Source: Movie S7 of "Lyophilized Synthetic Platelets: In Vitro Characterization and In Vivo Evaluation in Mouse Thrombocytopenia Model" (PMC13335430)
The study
The authors make liposome nanoparticles (synthetic platelets, SP) carrying peptides designed to bind von Willebrand factor (VWF), collagen and activated platelets. They test SP and a freeze-dried version (Lyo-SP) in human plasma and blood, and Lyo-SP in mice.

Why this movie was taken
It is one of four microfluidic conditions: normal platelet-rich plasma, thrombocytopenic plasma (TCP, 20,000 platelets per µL), TCP + SP, and TCP + Lyo-SP. By its number in the text this is TCP + SP; the frames have no label, and SP and Lyo-SP carry the same red dye. One collagen-coated BioFlux channel is shown, with soluble VWF added, under flow at 60 dyn/cm². Green: human platelets (Calcein AM). Red: Cy5-labelled particles, 1000 per platelet. Methods give 10 min of flow; frame interval, scale and flow direction are not given.

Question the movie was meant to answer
What do platelets and particles do on the channel surface over time under flow, and how are the two signals placed relative to each other?

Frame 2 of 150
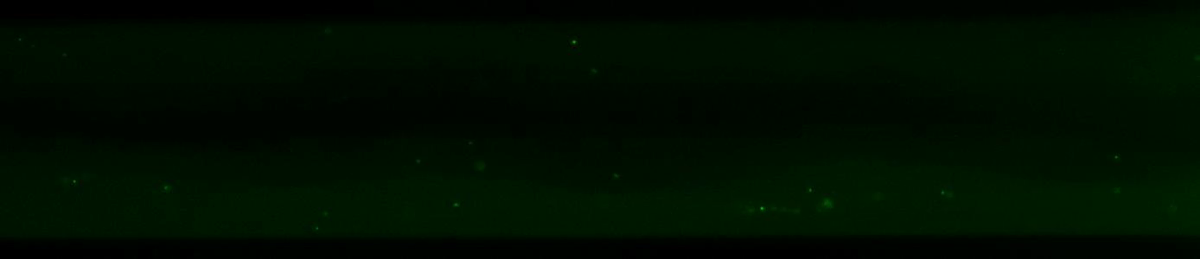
This channel mimics an injured vessel wall, where platelets must attach to exposed collagen against fast flow. At arterial-type shear such as 60 dyn/cm², other work shows that soluble VWF binds collagen and stretches open, exposing A1 domains that catch platelet GPIbα in brief, rolling bonds. Collagen signalling through GPVI then activates the platelets, and the integrins α2β1 and αIIbβ3 turn capture into firm adhesion and aggregation. At 20,000 platelets per µL, too few platelets reach the wall to build this layer well. The synthetic platelets carry peptides for VWF, collagen and activated platelets, so they should settle on the same surface and help gather the few platelets present. The movie tests whether they do, and whether the two populations end up together.

The surface is still almost bare. Roughly twenty small calcein-loaded spots, probably single platelets or small groups, lie scattered along the channel, more of them toward one side wall, and a few form a short row along the channel axis. One frame cannot show whether they are attached or passing, and calcein does not report activation. The diffuse calcein haze is probably unfocused platelets or free dye. No clear Cy5 signal is visible, so particles have not detectably accumulated.

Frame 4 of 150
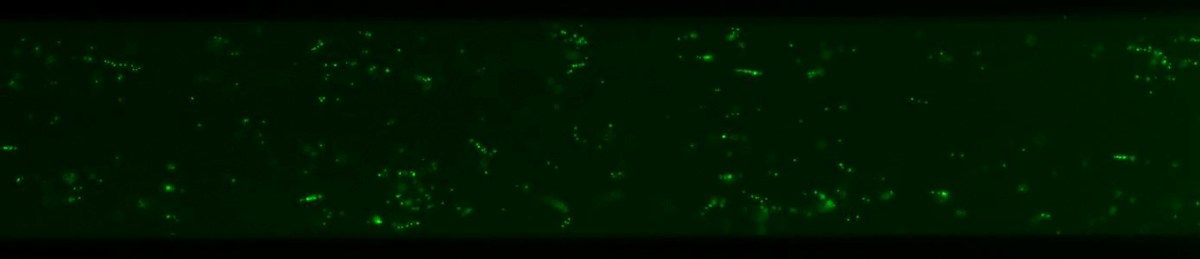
Platelets are now reaching and holding the collagen–VWF surface, rising from about twenty spots to well over a hundred. The diffuse calcein haze, uneven before, now spans the channel more uniformly, so part of this surge is probably labelled plasma filling the lumen rather than a change in adhesiveness. At least a few early sites are real attachments: the group near one side wall stays in place and enlarges, while many fainter spots do not persist.

Some platelets form beaded rows, mostly along the channel axis. One row fills in where two separate pairs of spots stood before, which favours new platelets docking beside held ones, perhaps along collagen fibres or flow-stretched VWF. A platelet rolling in steps and recorded at several positions could look similar. Brighter, blurred clumps hint at early aggregation, though calcein cannot confirm activation.

Cy5 is still not clearly detectable, so this first capture cannot yet be credited to the particles.

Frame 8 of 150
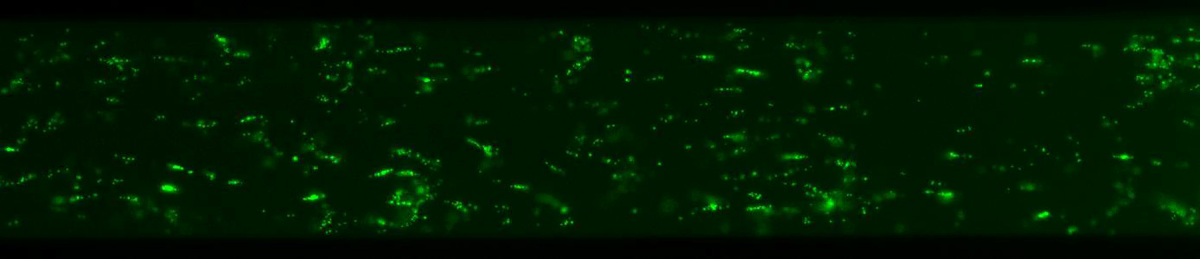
Platelets are now moving from scattered capture to local aggregation. Sites already held recruit more cells: near one side wall, pairs and short rows thicken over successive frames into brighter clusters stretched along the channel axis, and new attachments appear between them. The calcein haze barely changes while the spots multiply, so this rise reflects adhesion rather than labelled plasma filling the lumen. Many rows keep their positions as they fill in, which weakens the earlier idea that they are tracks of single rolling platelets.

Growth beside held platelets fits αIIbβ3 bridging through VWF or fibrinogen, probably reinforced by released ADP and thromboxane, though calcein shows none of these. Coverage stays patchy, with one stretch still sparse, perhaps because collagen is unevenly deposited. Some clumps brighten and then shrink or rearrange, so part of this aggregation is still reversible.

Cy5 remains undetectable at the growing clusters, so particle involvement is still unproven.

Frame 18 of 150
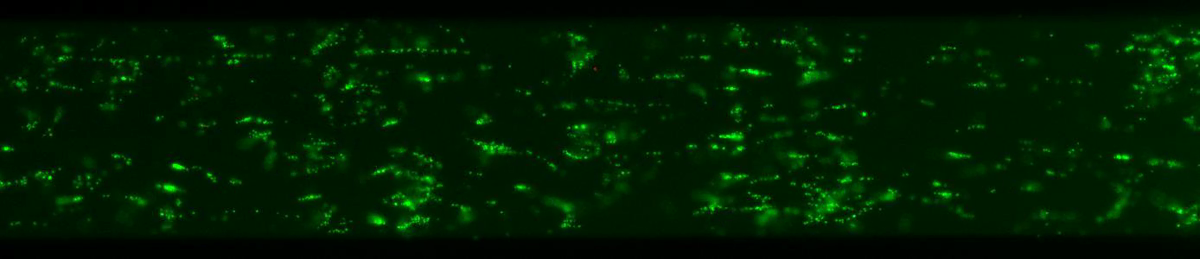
Platelet recruitment continues but now mostly extends and reshapes existing aggregates. Beaded rows lengthen along the channel axis, most clearly a long one near a side wall, while many clusters keep their positions. Each added platelet probably offers fresh αIIbβ3, and bound VWF or fibrinogen, to the next.

These aggregates are not yet stable. One dense clump near the opposite wall brightens early, then loosens into separate spots with a dimmer core. Beside it, a blurred mass swells, stretches obliquely and weakens, although its base stays put. The blur suggests platelets stacked above the focal plane, where drag is stronger. Weak or partly activated contacts would let such tops bend, rearrange or shed; flexing out of focus could also contribute to the dimming. The sparse stretch still fills poorly.

One faint Cy5 speck has appeared beside a mid-channel cluster near the side wall. It has held the same place since about frame 12, so it is probably the first detectably captured group of particles. A single dim site cannot explain the platelet growth.

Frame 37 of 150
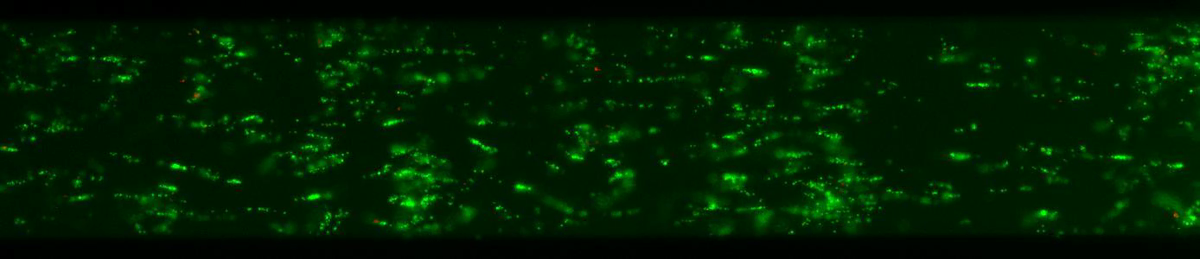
Synthetic platelets are now detectably held on the surface, though only at about ten sites. The Cy5 speck beside the mid-channel cluster stays in place and brightens, supporting its earlier reading as captured particles. Others appear and persist within a loose platelet group and near the side walls. Single liposomes are probably too dim to see here, so each spot is likely a local accumulation. Binding to VWF, collagen or activated platelets could each place them here. Most platelet aggregates still lack visible Cy5, so close association is the exception so far.

The platelet layer, meanwhile, turns over more than it grows. Its coverage rises by about a quarter, while roughly four-tenths of the area it occupied at the start of the interval is vacated. The dense clump near one wall brightens, loosens and brightens again at the same site, while a smaller aggregate compacts and then draws out along the channel axis. Anchored bases with changing tops suggest that new arrivals only modestly exceed shedding and rearrangement under shear, probably because many platelet–platelet bonds remain reversible. The sparse stretch still has few platelets.

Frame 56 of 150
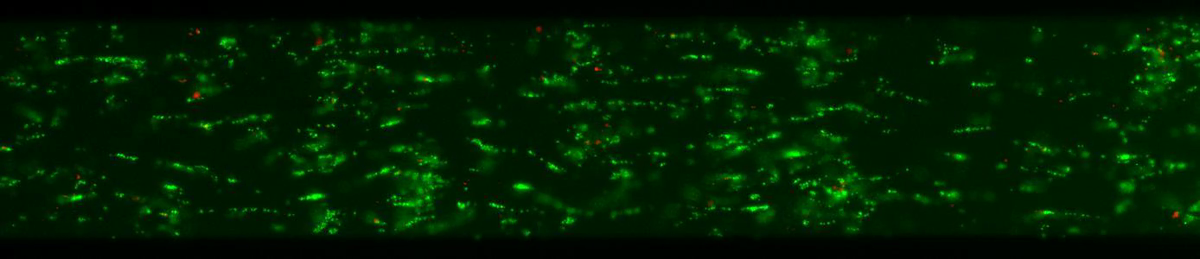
Synthetic platelets are now accumulating steadily, while the platelet layer mostly remodels. Cy5 sites rise from about ten to nearly forty. Several early ones stay put and brighten, so particles probably keep joining sites that already hold some.

The clearest case is the dense platelet clump near one wall, where one or two faint Cy5 spots grow into a small persistent group at its edge. Activated platelets or VWF held among them could be the binding partner. Other Cy5 spots sit near the opposite wall with little calcein beside them, which fits direct capture on collagen or bound VWF, although platelets that have since detached could also have left them there. Nearly all the clearer Cy5 sites lie on or right beside platelets, but only about half overlap them.

Particles have not visibly stabilised this clump: its core still brightens and loosens repeatedly. Nearby, an oblique platelet row thickens and then breaks up, while an elongated aggregate holds its position throughout, so bond strength probably differs from site to site.

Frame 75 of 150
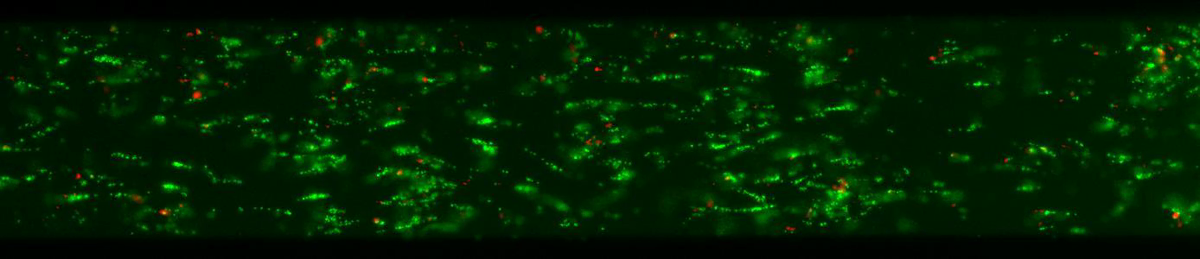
Synthetic platelets are now building up much faster than the platelet layer. Cy5 sites roughly double and the area they cover about triples, with older ones brightening in place, whereas platelet coverage gains less than a tenth and much of it exchanges. Particles appear to leave less readily than platelets, probably because each carries many ligands and, being small and close to the wall, feels little drag.

At the dense clump, the Cy5 patch enlarges and stays put while the platelets around it brighten, spread into a blurred streak and loosen again. That persistence suggests the particles hold to the surface, bound VWF or a stable platelet base rather than to the shifting top. A new Cy5 spot also forms beneath the elongated aggregate and remains while the platelet body dims, blurs and partly re-brightens, so this aggregate is less stable than its fixed position implied.

Some signals now overlap, notably in a large cluster near the opposite wall, but most still lie side by side. Particles are joining platelet sites; improved platelet retention is not evident.

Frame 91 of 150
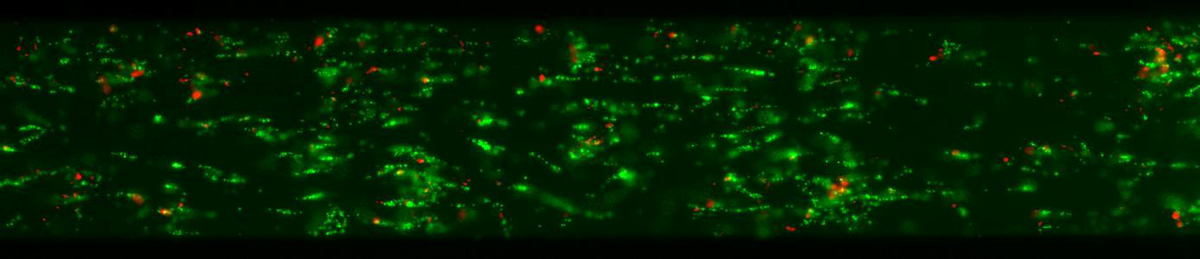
Synthetic platelets now concentrate where they have already accumulated, producing mixed aggregates, while the platelets around them still turn over. At the dense clump, platelets loosen first. A second Cy5 patch then appears beside the original, both brighten, and they merge into a nearly continuous mass. Cy5 in this mass roughly doubles while its calcein holds nearly level, so particles are being added among platelets rather than replacing them. Captured platelets and VWF probably supply binding sites, though particles may also be trapped between cells; overlap in one projected image does not prove direct contact.

Particles also arrive in bulk. Around frame 90 a compact Cy5 body appears within a single frame step on a platelet cluster near one side wall and stays there. This probably reflects capture of a preformed particle clump.

The elongated aggregate keeps its small Cy5 spot at the sharp end while a blurred tail extends along the channel, consistent with a wall anchor and a raised body. One spot cannot show that particles stabilise it. Nearby beaded rows without obvious Cy5 thin or shorten.

Cy5 also increases near the side walls and at a few sites in the sparse stretch, where platelets remain few. Particle capture therefore does not by itself ensure platelet recruitment.

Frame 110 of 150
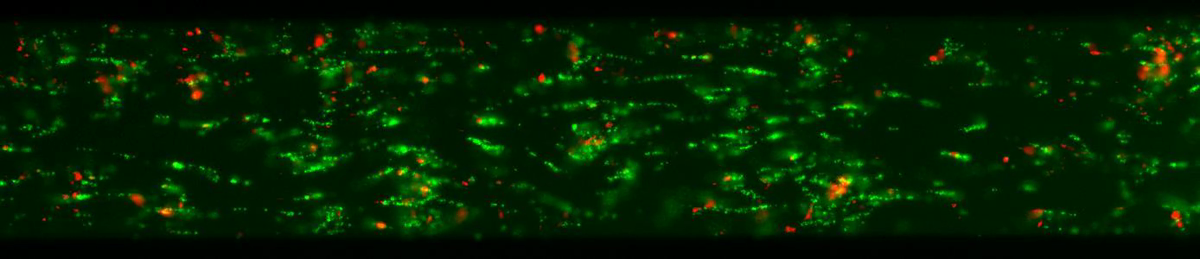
Synthetic platelets keep consolidating at established sites, while the platelets around them exchange. At the dense clump, the Cy5 patches fill in and thicken into one broad mass that stays put while nearby calcein changes. The large cluster near the opposite wall also shifts from mixed signal toward Cy5. In both, calcein holds about level while Cy5 climbs, so the shift comes from added particles rather than lost platelets. Captured particles may help hold further particles, through VWF or platelets.

Capture is not always lasting. The compact Cy5 body that landed on a cluster near one side wall edges along the channel and is gone by frame 95, leaving the platelets beneath it. A clump held by few bonds and raised into the stream probably feels more drag than particles added piece by piece.

Along beaded rows, short Cy5 segments stay put while neighbouring platelet beads fade and, in at least one row, refill. Their alignment suggests a shared collagen or VWF track.

Platelet turnover continues. One rounded group brightens, then disperses into specks, while a diffuse mass nearby condenses into an elongated aggregate without obvious Cy5. The older elongated aggregate keeps its Cy5-marked anchor as its body changes shape. Particle capture is therefore mostly lasting, but local aggregation does not require it.

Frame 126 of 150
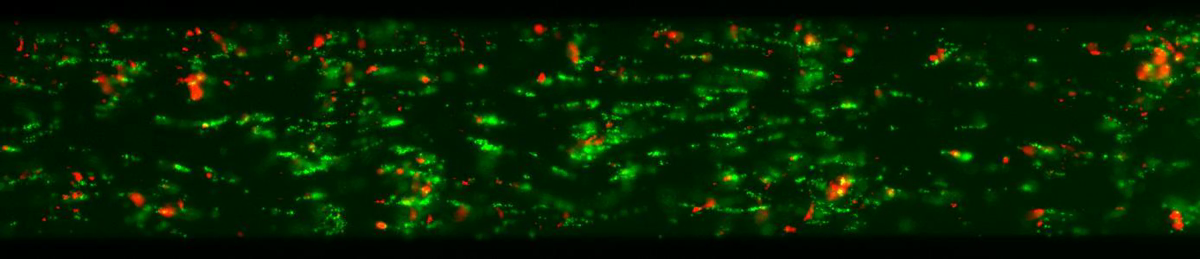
Platelets are still exchanging at a near-constant level while synthetic platelets keep adding at an undiminished rate. Few new Cy5 sites appear, but the area they cover grows by more than a third, mostly on masses already in place. One particle mass toward a side wall fills in from separate patches to a dense body, partly through a sudden gain around frame 115 that probably reflects capture of a clump. Cy5 in the dense clump holds its position as beaded platelet rows beside it thin.

Losses and gains of platelets occur together. One unmarked spindle fades early and another dims gradually, while a longer one loses one tail and keeps a compact head with a beaded row behind it. Elsewhere, a new platelet row forms along the channel axis, so the surface can still capture cells. Losses therefore probably reflect reversible bonds under drag, although bending out of focus or dye loss could contribute.

A nearby aggregate with Cy5 at one end also shrinks, losing its blurred calcein extension while its Cy5-marked base persists. Particles may mark, or help hold, the anchored base, but do not visibly protect the outer platelets. The sparse stretch remains poorly covered despite its retained Cy5.

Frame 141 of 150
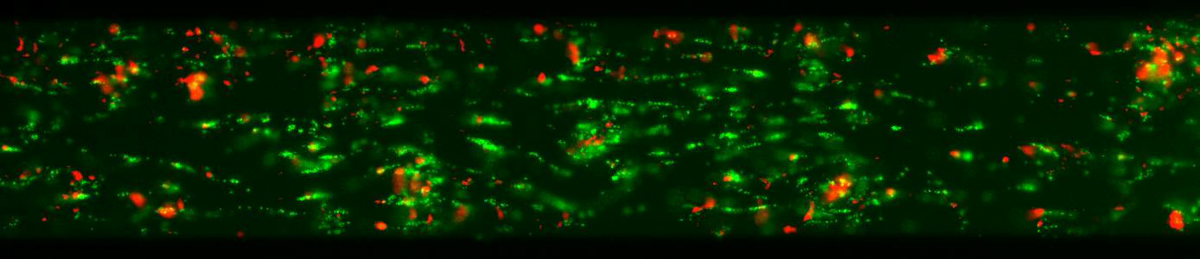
Synthetic platelets are again arriving as larger bodies, while the platelet layer makes its clearest net gain since the early capture. At frame 127 one blurred, elongated Cy5 body appears within a single frame step beside a beaded platelet cluster near one side wall, and it remains. A fainter neighbour was already there and brightens gradually. A second sudden gain follows at about frame 138, on a cluster near the opposite wall. Such jumps probably reflect capture of preformed particle clumps, perhaps shed from upstream, on platelets or VWF raised above the focal plane. Existing particles swinging into view are a weaker alternative.

Platelet coverage rises by about a tenth, at places without visible Cy5 as well as near it, so captures now outnumber losses. Turnover continues all the same: unmarked aggregates repeatedly compact into spindles and loosen in place, consistent with reversible contacts under drag, and one long platelet row loses most of its length while another forms nearby.

Other particle masses hold their positions. One small site keeps Cy5 and calcein side by side, and a branched Cy5 structure persists as calcein beside it fluctuates. Particles remain the more durable deposit, but gains away from them mean this movie alone cannot show that they increased platelet adhesion.

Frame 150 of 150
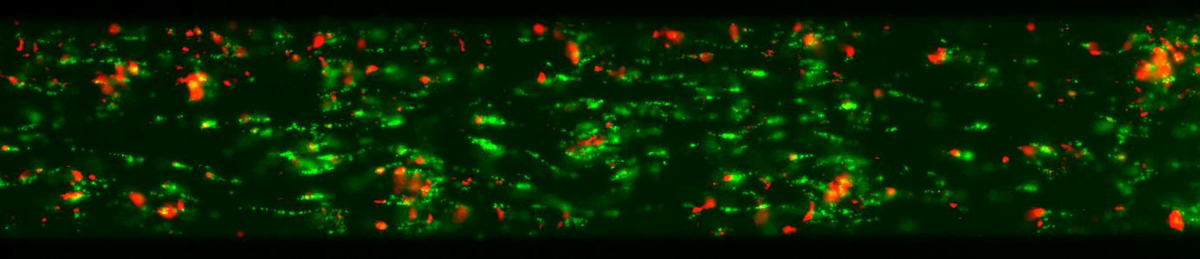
The platelet layer ends almost level, but synthetic platelets are still accumulating. The area covered by Cy5 grows by roughly a tenth in these last nine frames, about as fast as before, and the largest masses keep brightening. The large particle mass near one side wall and the branched Cy5 structure beside it hold their place. The particle deposit has therefore not saturated, so it still finds binding sites or makes new ones.

At a small mixed site, Cy5 stays at one end while a beaded platelet row extends from the other along the channel axis. About two-thirds of the smaller Cy5 sites have more platelet signal on that same side, probably downstream of an anchor. Platelets can therefore still dock beside particles, but gains also occur without them: one unmarked row thickens and thins again, and another fills in nearby. Two unmarked spindles shorten or dim, consistent with reversible bonds.

Over the movie, platelets arrived first and particles accumulated later, mostly beside platelets and overlapping them in a few large clusters. Whether particles increased adhesion requires comparison with the thrombocytopenic channel lacking them.

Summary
At a wound-like surface under fast flow, other work shows that collagen-bound VWF catches platelets through GPIbα, and GPVI and integrins then make some attachments firm (PMC6763557). Here platelets arrived first: about twenty spots at frame 2, more than two hundred by frame 4, and beaded rows and clusters along most of the channel by frame 18. If 150 frames span the stated 10 minutes, this took roughly the first minute. Growth then slowed but did not stop: platelet coverage was about 9% of the channel at frame 18, 11% at frame 37, 13% at frame 110 and 15% at frame 150. Cells exchanged throughout. Aggregates compacted, loosened and reformed on fixed bases, probably because many contacts stayed reversible under drag.

Synthetic platelets became visible later, at one site from about frame 12, about ten by frame 37, some eighty by frame 75 and over 150 by frame 110. Mostly they built up gradually in place, but some arrived as clumps (about frames 90, 115, 127 and 138), and the frame 90 clump was lost by frame 95. Their area was still rising at frame 150, so the deposit had not saturated.

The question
Timing and placement are fairly clear. Platelets cover the surface first, and particles then build at fixed sites, at a roughly constant rate from frame 91. Nearly nine in ten clear Cy5 sites lie on or right beside platelets, against about four in ten expected by chance, and roughly a third overlap them. Many platelet aggregates never show visible Cy5. Projected overlap cannot prove binding, and single liposomes may be too dim to detect.

Whether particles increased adhesion stays open. The companion channel that by its movie number is the thrombocytopenic control reaches only about 4% coverage and levels off by about frame 91, the normal-platelet channel reaches about 33%, and the Lyo-SP channel reaches 17% and is still rising. This fits a benefit. However, these are single movies with different background levels, and this channel was already far ahead of the control by frame 8, before any Cy5 was visible. Undetected particles or a difference between channels could explain that. Platelets near Cy5 do persist better, but those same places held platelets better before Cy5 appeared, so particles may mark stable sites rather than create them. In cirrhotic blood, first-generation liposomes with three such peptides did not improve thrombus formation under flow (PMC12934299).

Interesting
Particles stay where platelets turn over. Between the later notes, 95–99% of Cy5 area is retained but only about 60–75% of platelet area. In the largest masses calcein does not fall as Cy5 rises, so particles are added to platelets there rather than replacing them. Multivalent binding or trapped VWF could make capture self-reinforcing; the mechanism is a guess. Tests include a particle-free wash, and particles lacking one peptide at a time.

About two-thirds of smaller Cy5 sites have more platelet signal on the same side along the channel (frames 126–150). Particles may mark or strengthen an upstream anchor, or simply collect there. Confidence is moderate for the pattern and low for the cause. Recording flow direction, confocal imaging, and raising shear while comparing detachment of marked and unmarked bodies would help.

Platelets form beaded rows along the channel axis (from frame 4), and short Cy5 segments stay put while beads beside them fade or refill (frame 110). Both may share collagen fibres or stretched VWF strands. The rows are clear; the track is speculative. Labelled VWF, ADAMTS13 or A1 blockade could test it.

